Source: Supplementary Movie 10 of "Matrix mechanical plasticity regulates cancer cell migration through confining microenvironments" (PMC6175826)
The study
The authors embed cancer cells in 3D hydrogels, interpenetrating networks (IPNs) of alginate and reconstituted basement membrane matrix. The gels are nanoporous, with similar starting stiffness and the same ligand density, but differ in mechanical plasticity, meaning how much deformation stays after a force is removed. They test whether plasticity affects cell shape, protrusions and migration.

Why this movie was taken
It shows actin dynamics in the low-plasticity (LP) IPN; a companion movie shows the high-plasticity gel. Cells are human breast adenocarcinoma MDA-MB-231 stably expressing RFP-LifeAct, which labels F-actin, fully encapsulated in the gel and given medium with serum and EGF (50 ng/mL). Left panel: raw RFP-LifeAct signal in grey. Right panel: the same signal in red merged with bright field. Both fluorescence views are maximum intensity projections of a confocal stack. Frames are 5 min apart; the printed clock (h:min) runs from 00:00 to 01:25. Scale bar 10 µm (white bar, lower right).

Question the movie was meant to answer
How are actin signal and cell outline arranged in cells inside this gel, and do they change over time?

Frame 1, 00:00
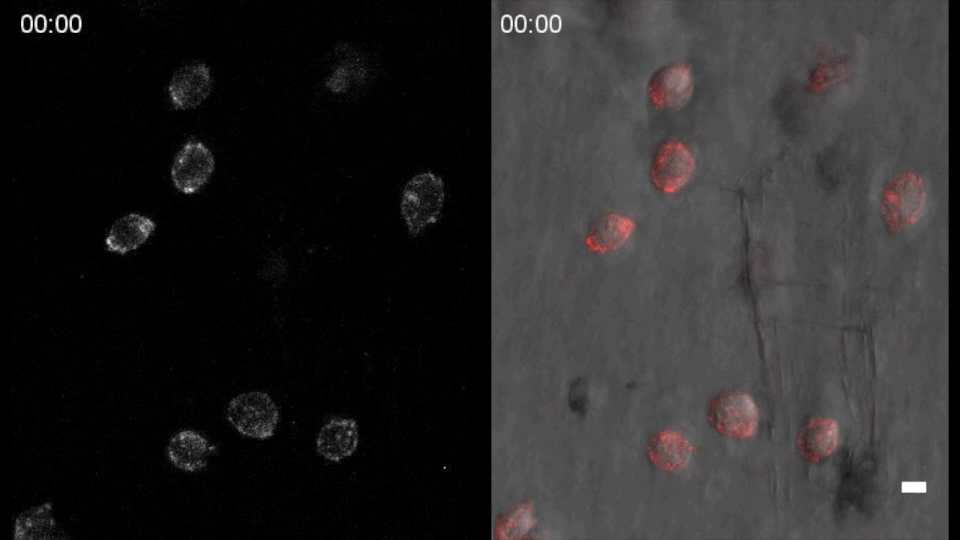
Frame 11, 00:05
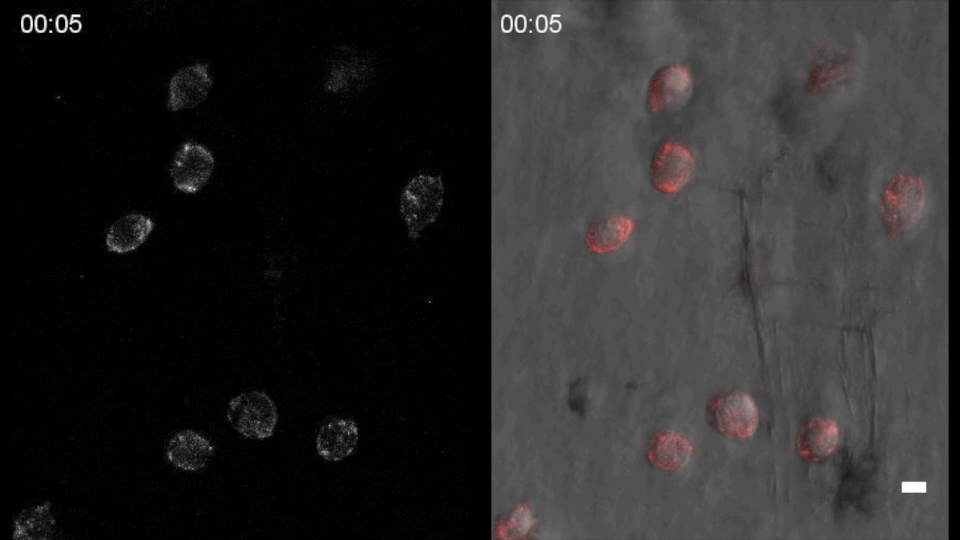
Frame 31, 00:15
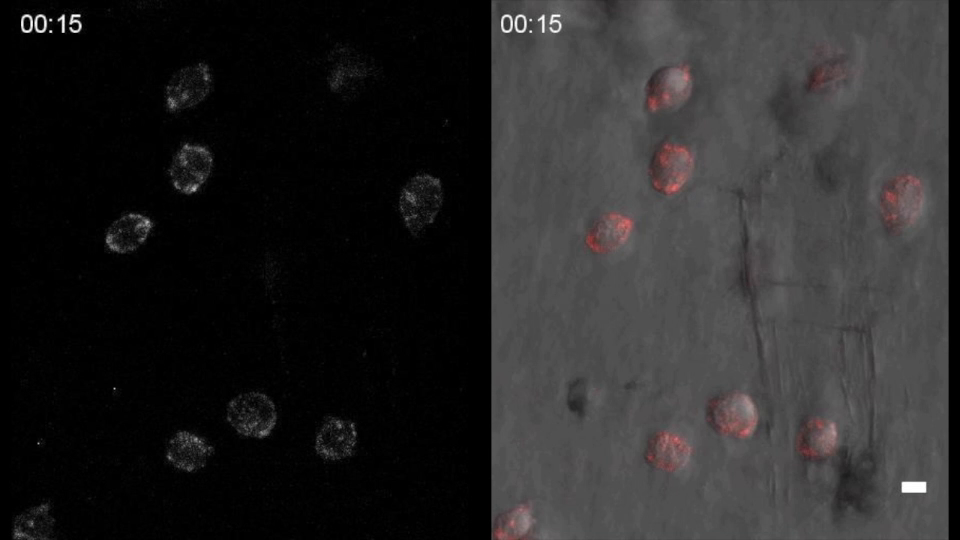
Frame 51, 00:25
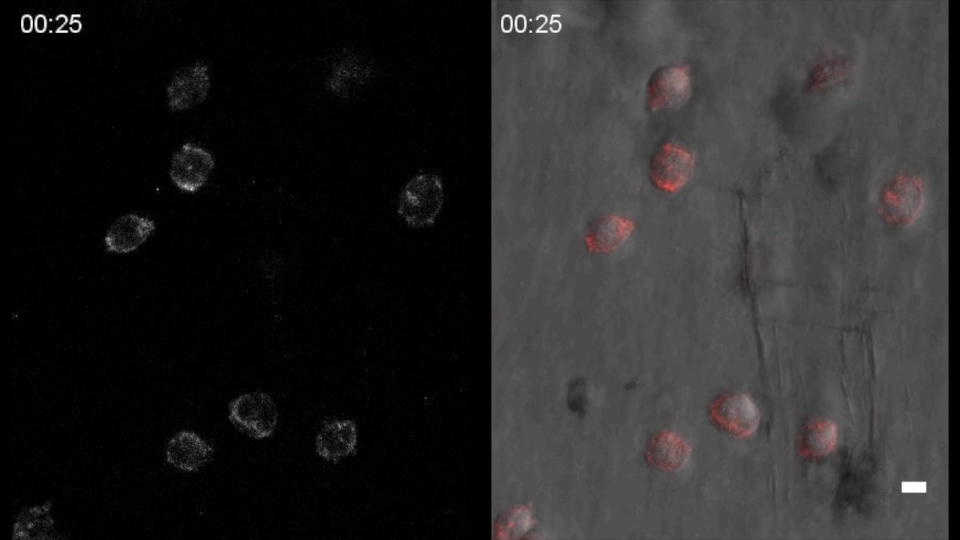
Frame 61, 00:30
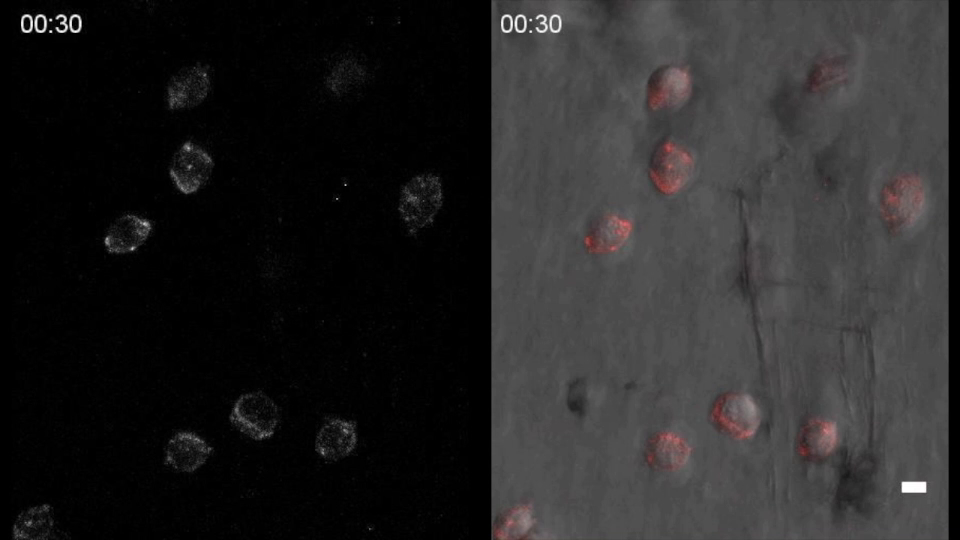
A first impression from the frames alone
One nub shortens and returns at the same site throughout the movie. Seen: the nub goes from about 3 to 1 µm by 00:05, holds at 1-2 µm, brightens at 00:40, nearly flattens by 00:50, and is visible again at the old site by 01:15. The rest of the outline stays round. Established: invadopodia are F-actin-rich protrusions that can repeatedly extend and retract. Inference: this may be an invadopodium-like machine stalled by the gel, or an adhesion or local gel weakness that restarts protrusion. Site memory lasting over an hour is long compared with cortical filament turnover.

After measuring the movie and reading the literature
A tiny cell bump shrinks and returns
One cancer cell held in a gel that mostly springs back has a tiny actin-rich bump that shrinks and returns twice at the same place in 85 minutes, a small example of behaviour the source paper already plots.

Two things are missing before the claim. The cause cannot be tested: the movie has one actin marker, no gel beads, no z data. And full loss of the nub before its return is not shown. What stands is a description of 1 cell with 2 returns.

On that cell a small actin-rich nub points right. In a free search its bearing holds the strongest outside actin at 14 of 18 time points and the tallest outline point at 15 of 18. The nub is 2.3 µm tall at the start, 1.2 µm at 5-10 min, 1.7-2.2 µm at 15-40, 0.9-1.5 µm at 45-70, 2.2 µm at 80 and 1.1 µm at 85, against outline scatter of 0.3-0.5 µm. At 10, 60, 65 and 85 min its actin does not stand out. So the site is secure and the long low phase is likely real, but the blocks were chosen after seeing the trace, 10 of 72 angle windows drop as much, and successive values are barely correlated. No rhythm can be claimed.

Drift is small, brightness steady after 10 min, and five sites on other cells do not follow this one. With the nub masked, the cortex matches the first frame within 5° at 16 of 17 time points and the 60 min frame at 17 of 17, so in-plane turning is rejected. Out-of-plane tilt is less likely but not excluded: inner texture falls to r=0.17 at 85 min, against 0.00 for rotated controls.

Stalled invadopodium, adhesion-anchored protrusion, membrane stub and gel dent all remain open. The paper calls LP traces invadopodia extension yet reports limited cortactin-actin colocalisation and diffuse TKS5 in LP. Site memory is not a rule: the right-hand cell's protrusion fades after 35 min and does not recover. Nor is return confined to this gel: 1 cell in the high-plasticity movie loses a protrusion at 60-65 min and has it on the same side by 75-95, by eye.

The paper carries nearly all of this. Fig. 3e follows one LP protrusion between about 1 and 7 µm over 6 h; Supplementary Fig. 7d gives eight LP traces. Fig. 2i shows an HP protrusion cycling on one side, and Fig. 5 draws re-extension into the same opening. What remains new is a measured fixed bearing for one LP cell, already implied by tracing a single protrusion. The finding is real and ordinary. Fast 3D imaging with adhesion and cortactin markers would show whether the base survives when the nub is flat.

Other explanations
(1) Stalled invadopodium: for, the paper labels LP traces 'invadopodia extension'; against, it finds limited cortactin-actin colocalisation and diffuse TKS5 in LP. Untested here; about 25%. (2) Adhesion-anchored filopodium-like protrusion: fits a fixed base; untested; about 30%. (3) Persistent membrane stub with flickering actin: the edge used here is itself an actin edge and the bright-field crop is too coarse to decide; about 25%. (4) Gel weakness or dent: for, Fig. 4g shows densified matrix lasting after retraction, but in the high-plasticity gel; no labelled gel here; about 10%. (5) Turning of a static bump: in-plane rejected; out-of-plane tilt not excluded; about 5%. (6) Debris or pixel noise alone: noise can make single ups and downs but not the site; debris would not extend and shorten; about 5%. Count against site memory as a rule: the right-hand cell's protrusion at 100° is 0.31-0.61 until 35 min (0.04 at 25 min, possibly an outline slip) and 0.05-0.19 afterwards, so it did not return to strength.

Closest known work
Nearest: PMC6175826, the source, opened. Same cells, gel and behaviour (short LP protrusions that shorten and regrow, Fig. 3e, Supplementary Fig. 7d); same-side re-extension shown for HP (Fig. 2i) and drawn in Fig. 5. Left as new: only a measured fixed bearing for 1 LP cell. PMC8942371 (opened): local protrusion-retraction cycles with Rac1/RhoA activity, mostly within 2 µm of the edge; flat collagen-coated polyacrylamide gel, not a confined round cell. PMC8786978 (opened, passages): model of invadopodia protrusion in a fibre network; simulated. PMC8130409 (opened, passages): review giving invadopodia lifetimes over 1 h, so an hour-long site is ordinary if this is one. Seven searches were made; none gave a closer paper.

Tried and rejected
First outline by binary opening gave false 5-8 µm protrusions and jumping centroids when dim interiors failed to fill; replaced. 'Nub at every time point' rejected: the window had forced it; the free search gives 14 or 15 of 18. Interior texture 0.63 at 85 min as proof against tilt rejected: with only the inner disc it is 0.17. The first rotation test included the nub and, against the 40 min frame, gave three large lags (90, -85, 95°) at low correlation; with the nub masked and a ±60° search that reference gives 16 of 17 within 5° and one at 30°. A 40 min rhythm rejected: autocorrelation 0.41 at lag 40 but 0.08 at lag 5, two cycles only. 'All seven cells have a persistent bearing' (7 of 7) is weak evidence, because an order-2 outline fit can leave fixed residuals at the poles of non-round cells, and some values barely pass (0.13 against 0.10). Part of the a check script stopped on an index error after its main results had printed.

